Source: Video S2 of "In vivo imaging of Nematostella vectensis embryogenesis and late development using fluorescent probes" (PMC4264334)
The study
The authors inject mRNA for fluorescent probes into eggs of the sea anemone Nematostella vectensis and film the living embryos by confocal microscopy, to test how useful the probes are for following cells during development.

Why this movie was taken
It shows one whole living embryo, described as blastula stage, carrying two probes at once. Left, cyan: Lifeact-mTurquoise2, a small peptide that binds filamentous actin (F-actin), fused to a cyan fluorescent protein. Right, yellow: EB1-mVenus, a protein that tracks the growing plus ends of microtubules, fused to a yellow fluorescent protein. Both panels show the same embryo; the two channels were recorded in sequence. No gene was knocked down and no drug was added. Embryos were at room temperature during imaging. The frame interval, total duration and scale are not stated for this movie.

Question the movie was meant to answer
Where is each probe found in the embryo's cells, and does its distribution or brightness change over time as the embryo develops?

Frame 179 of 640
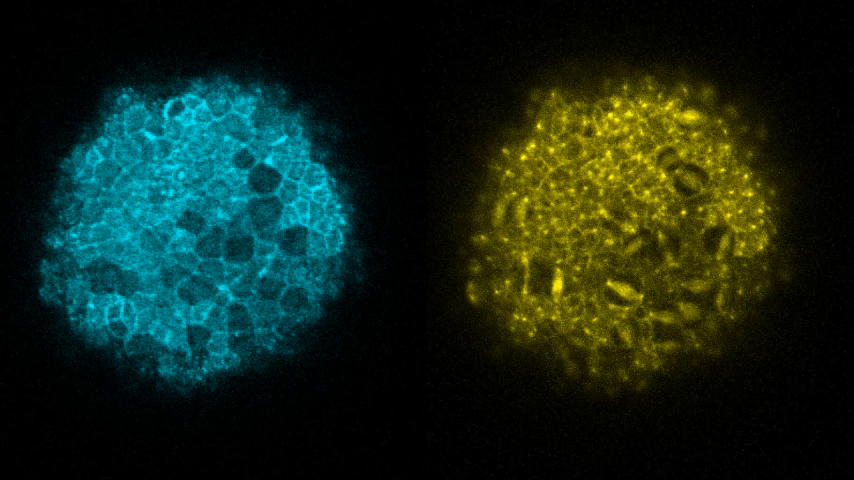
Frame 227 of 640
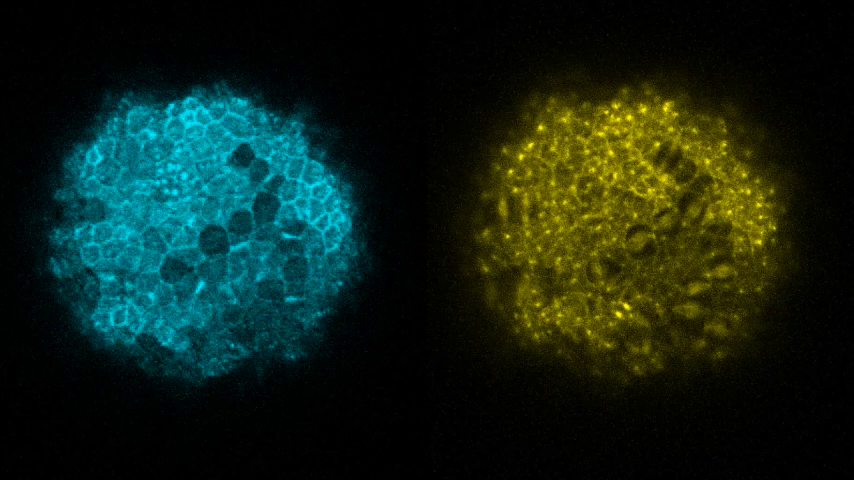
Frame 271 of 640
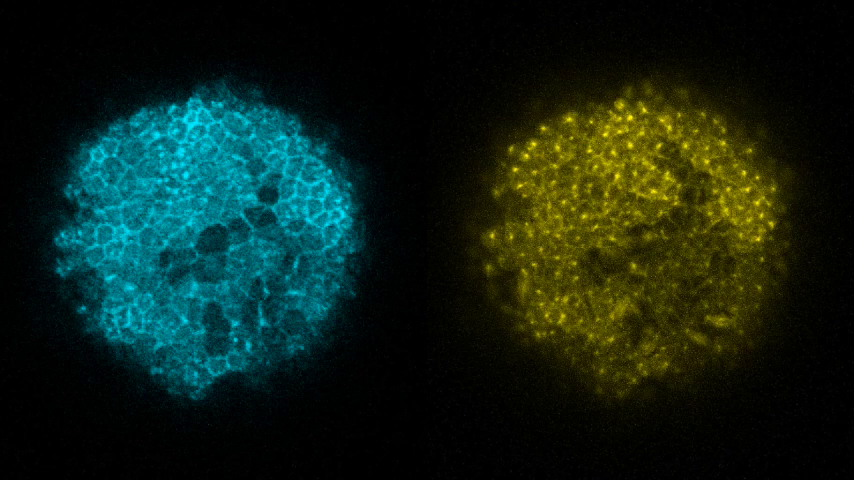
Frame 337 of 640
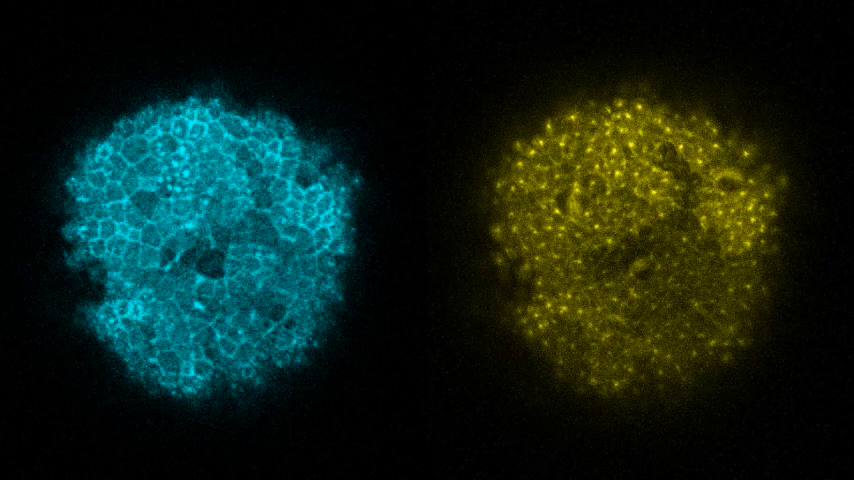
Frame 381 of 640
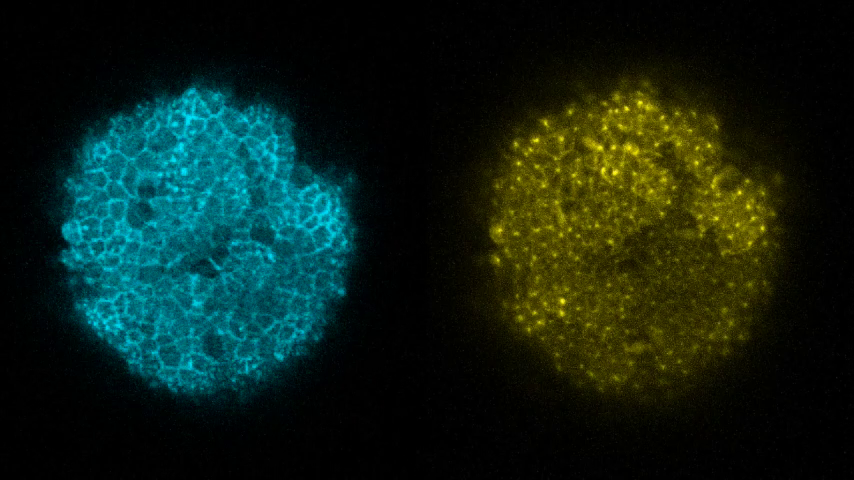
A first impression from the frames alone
A persistent cluster of round F-actin beads marks the site that later folds. Seen: the Lifeact close-ups show about a dozen compact, round bright spots, each much smaller than a cell, grouped in one patch. They are recognisable at 153, sharp at 200-381, and still present at 411-435. At 451-498 they line the lower edge of the notch. The spots outlast the transient daughter-contact bars, and comparable groups are inconspicuous elsewhere. The notes mention grainy cortex but not this discrete cluster. Inference: they could be medial apical actin foci in cells with small or constricting apices, actin at ciliary bases, clustered microvilli, or material at the animal pole near the polar bodies. If they are medial apical actin, this patch was mechanically distinct long before it bent. Other work describes animal-pole oscillation in early blastulae, but the pole is not identified here.

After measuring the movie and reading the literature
Bright beads may be nuclei, not folding machinery
A real, lasting group of round bright spots in one living sea anemone embryo is more likely to be ordinary cell nuclei than a contractile patch preparing to fold, because two of the seven spots followed, and three others seen by eye, vanish as a cell divides; no nuclear marker was filmed to prove it.

No nuclear marker or z-stack exists for this embryo, and my one systematic test of the nuclear explanation was negative, so what follows is a preference, not proof.

In the upper-left centre of this Nematostella blastula there is a real group of round Lifeact spots. They appear in both encodings of the embryo, Videos S1 and S2, and persist for tens of time points. Grouping is moderate: in 6 of 11 windows, those from frame 201 to 411, 8-9 of the 30 roundest spots share one small circle, but a stricter detector gave no significant group. The first reader's observation is largely sound, with 'absent elsewhere' overstated.

The mechanical reading has little support. EB1 is depleted at all seven bead centres, and 7 of 10 strictly detected sightings had an EB1 focus 4-5 px away; the other 3 did not. Two of seven followed beads, A and B, disappear as EB1 rises and their cells darken into mitosis. By eye, two lower beads do so in separate cells, as does one in nine displayed mitotic events elsewhere.

That sequence resembles a nucleus. The paper reports Lifeact in nucleoplasm and at the nuclear boundary, centrosomes beside it, brightening, then loss, and two younger movies show nuclei as round discs. That the plane reaches nuclear level only in this patch is an untested inference.

Several results resist it. At 27 mitotic onsets, beads were no commoner than at random sites. The 2.1-fold flash described by the paper is absent in A and B. C was not seen to vanish with its own spindle. The four D beads lie 8-9 px apart, closer than EB1 foci usually do. Three sightings lacked a nearby focus. EB1 depletion had no matched control. Microvillar bundles or medial actin could explain part of the group, and a medial actin focus could also be lost at mitosis.

The beads do not simply mark the fold. At frame 471 C, E and F have dimmed with the notch and A and B were already lost in mitosis, but all four D positions remain bright beside it. The dent peaks near 471 and later varies. Apical constriction was not measured.

The finding is a genuine pattern in one embryo with a probably ordinary, unproven identity. The nearest known account is the source paper's own nuclear Lifeact; only the patch is additional.

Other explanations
(1) Medial apical actomyosin foci that prefigure folding, about 15%. For: persistent, about one per cell in A and B, beside a centrosome; loss at mitosis is also possible for a medial actin focus, so the mitotic losses do not exclude it. Against: 4 of 4 D positions stay bright outside the notch; EB1-focus spacing, a rough stand-in for cell size, was not smaller in the patch (18-22.6 px against 15.6-16.3 px, but only 3-5 foci per frame). Contraction and apical area were not measured. (2) Bundled microvilli or tufts seen end-on, about 20%, mainly for D1-D4. For: tight spacing; microvilli label strongly (Figure 5, S4). Against: loss with spindle formation, though cell rounding could also move tufts out of plane. (3) Actin at ciliary bases, about 5%: adjacent EB1 focus, but offset from it. (4) Polar-body or adherent material, about 3%: beads vanish cell by cell. (5) Compression, noise or misregistration, below 3%: same pattern in two separately scaled encodings that register exactly. (6) Mixed identities are quite possible and make up the rest.

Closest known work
PMC4264334 (source; opened) is nearest: same probes; a Lifeact-positive nucleus beside a centrosome, brightening and then lost at mitosis. Differs: larger, earlier cells at high zoom, and no mention of the patch. PMC4476184 (opened, passages only): Nematostella Lifeact::mTq2 with Par proteins; cortical actin above apical Par proteins, and Par components around nuclei and centrosomes; no round Lifeact cluster in the passages read. PMC3035026 (search entry only, not opened): archenteron invagination. PMC2791877 (search entry only, not opened): vertebrate nuclear migration. Left as new: only that a patch of such spots is visible in this one embryo at blastula stage, with unproven identity.

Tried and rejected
A first spot detector also took cell corners (304 long tracks). A 92nd-percentile ring rule gave no significant cluster; the 75th-percentile rule did. The rule was relaxed, and the patch centre chosen, after seeing the data, so its p-values are exploratory. A channel-offset script returned nothing and was replaced by a check. Followed traces after a bead vanishes jump to other features and were not interpreted. The general pre-mitotic bead test was negative in 27 events; it does not exclude off-centre nuclei. Not run: EB1 depletion at matched control spots, apical area, focal depth.

